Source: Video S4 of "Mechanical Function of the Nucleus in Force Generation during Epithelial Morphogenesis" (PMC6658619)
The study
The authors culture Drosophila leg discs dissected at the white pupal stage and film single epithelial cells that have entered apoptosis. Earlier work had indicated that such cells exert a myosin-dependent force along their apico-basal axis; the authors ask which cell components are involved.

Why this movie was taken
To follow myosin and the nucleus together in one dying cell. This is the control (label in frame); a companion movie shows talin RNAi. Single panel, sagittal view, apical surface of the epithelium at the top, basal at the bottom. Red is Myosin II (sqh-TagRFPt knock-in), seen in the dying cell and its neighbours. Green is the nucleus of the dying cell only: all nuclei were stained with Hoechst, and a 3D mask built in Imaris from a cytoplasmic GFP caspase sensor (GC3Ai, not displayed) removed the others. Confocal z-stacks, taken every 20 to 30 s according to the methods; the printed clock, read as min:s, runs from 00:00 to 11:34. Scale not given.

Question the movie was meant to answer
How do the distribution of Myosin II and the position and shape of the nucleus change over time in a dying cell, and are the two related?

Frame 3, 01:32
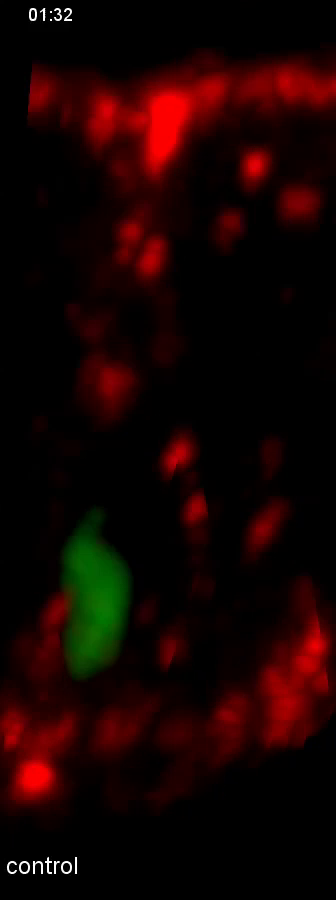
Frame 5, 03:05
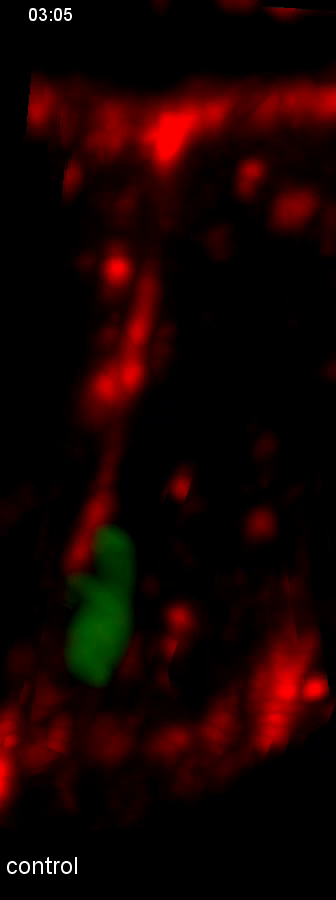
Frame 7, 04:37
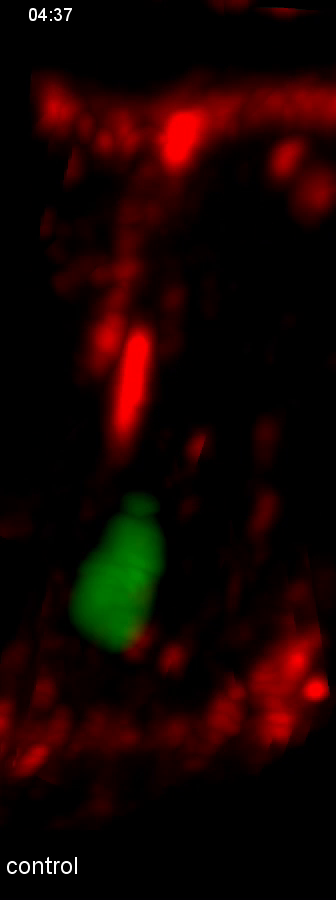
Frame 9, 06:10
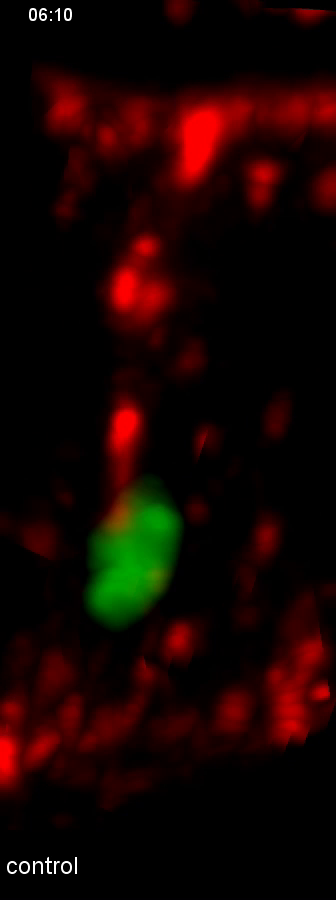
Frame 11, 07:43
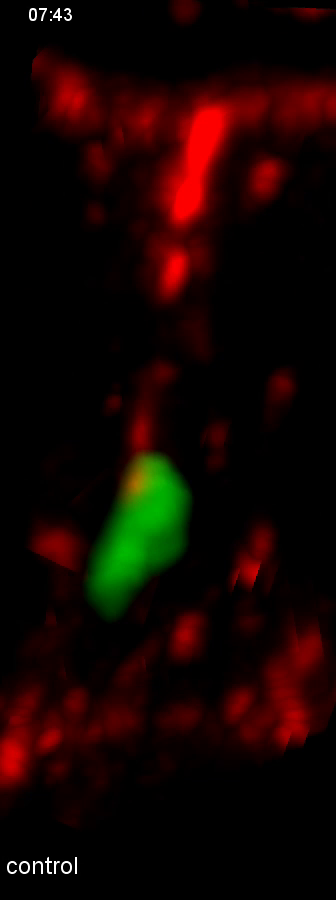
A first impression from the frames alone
Myosin travels basally toward the nucleus, then reverses and runs apically soon after contact. Seen: mid-height myosin shifts basally at first. The focus below the wedge at 00:46 is replaced by lower foci at 01:32 and 02:18. The centre of the rod then moves basally by roughly 7% of epithelial height from 04:37 to 06:10, as a tail reaches the nuclear shoulder. In the next 46 s a similar focus lies about 14% higher, by 07:43 about 10% higher again, and by 08:29 it has joined the column. Inference: the cell may deliver myosin along an apico-basal actin track and, once nuclear contact is made, switch to apical contraction, as in casting and reeling in. A contact-triggered switch would be new. The notes describe the apical return but not the preceding basal run as one cycle. Alternatives are waves of assembly and disassembly, or foci crossing the viewed section.

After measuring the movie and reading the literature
Myosin in dying cell moves down, then up
In one dying fly leg cell the motor protein myosin builds up towards the nucleus and then gathers back near the top, which matches the cable growth and shortening the authors already describe; whether touching the nucleus causes the return cannot be tested in this one movie.

First, what could not be tested: flow against turnover, and cause of the reversal. Both need photoconversion or many contact-aligned cells, and this is one cell at 46 s intervals.

A dying leg cell builds a myosin cable between its apical junctions and a basally parked nucleus, then shortens it. The first reader proposed that myosin is cast down to the nucleus and, on contact, reeled back.

The broad movement is there in this one cell. The myosin centre moves about 19% of epithelial height basally between 01:32 and 03:51 and about 13% apically by 07:43, in 6 of 6 measurement settings, with a smooth frame order that shuffling does not reproduce. Tissue surfaces are stable. Against this, corridors moved beside the cell also give large, though jumpy and differently timed, swings. The reader's positions are accurate: the rod shifts 8% basally, and a similar focus then lies 15% and a further 11% higher.

Travel of one object is not shown. From 04:37 to 06:10 the rod's apical edge recedes 78 px, its basal edge advances only 20 px, and it loses nearly two thirds of its intensity. Shortest-distance linking gives no reversal at 06:10-06:56. Mid-height loss matches apical gain in 3 of 6 settings; in the other 3 the column gains about twice or more as much, so new recruitment is possible.

Contact timing is mixed. A tail nears the nucleus at 02:18-03:05, withdraws, and meets it again at 06:10. The whole centroid turns at 03:05-04:37, before lasting contact, and the nucleus is already rising at 03:51. Yet the mid-height pool is most basal at 05:24 in 4 of 6 settings, and the fastest return is at 06:10-06:56 in 4 of 6, as the reader said. A trigger is neither supported nor excluded.

Of two other myosin movies, one (mmc2) shows extension then shortening; the talin RNAi one does not clearly.

The paper already states that the cable extends basally to a maximum and retracts, repeats this for this movie, and draws growth, contact and contraction. Fig 5A skips the interval with the rod and early tail; Fig S4 shows only how the nucleus was isolated. Two-way myosin flow is documented in dividing neuroblasts.

Conclusion: the cycle is ordinary cable growth and contraction already in the paper. What is left is a detail seen in one cell, a patchy cable with a separate mid-height rod; its cause is unknown and its generality untested.

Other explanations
1. Myosin delivered along a track and reeled in by a contact-triggered switch: about 6%. For: fastest return at or next to lasting contact, and mid-height pool peaks at frame 8 in 4 of 6 settings. Against: rod loses about 64% of intensity while 'moving' and its basal edge advances little; whole centroid turns earlier; n=1.
2. Local assembly/disassembly with little net transport: about 20%. For: rod fades, distance linking gives no reversal, column gains more than mid-height loses in 3 of 6 settings. Against: balance in the other 3; ordered smooth course.
3. Foci leaving the view, neighbour myosin or rendering as the full cause: about 4%. For: displaced corridors also give large centroid swings, cell shifts sideways, the nucleus is cut by a mask, clipping. Against: continuous visible cable, stable surfaces.

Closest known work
PMC6658619 (source, opened): same extend, contact, contract sequence. Left over: detached mid-height rod and foci, and a first approach that lets go.
PMC8508646 (review, passages opened): apical cable growth, nucleus coupling, force; no reversal of foci in passages read.
PMC6609679 (passages opened): transient tense apico-basal myosin cables in Snail-expressing and mesoderm cells; no contact switch in passages read.
PMC5680339 (passages opened): basally then apically directed myosin flows in dividing neuroblasts, with photoconversion and FRAP; two flows converging on the furrow, different cell state.
PMC13630385 (abstract opening only): two-way lateral/apical redistribution in ascidian siphon, over tissue stages.
Monier 2015 searched by title, not returned; not checked.

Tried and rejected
Focus linking across frames 9-10: ambiguous. My first reading, that mid-height loss equals apical gain, holds in only 3 of 6 settings and is downgraded. My first reading, that contact timing counts against a trigger, is withdrawn: other timing measures agree with the first reader. Displaced-corridor control did not cleanly separate the cell from background by amplitude. Apical dip as a force readout: noisy. Talin movie centroid: whole centre 251-277 at threshold 80, no clear cycle; faint cable, 276 s only, so no claim about talin. mmc2 centroid spoiled by unrelated foci; apex-connected tip 262 at 0:00, 465-487 at 3:30, 440 at 5:15, 416-422 at 7:00 serves as positive control for extension and retraction.

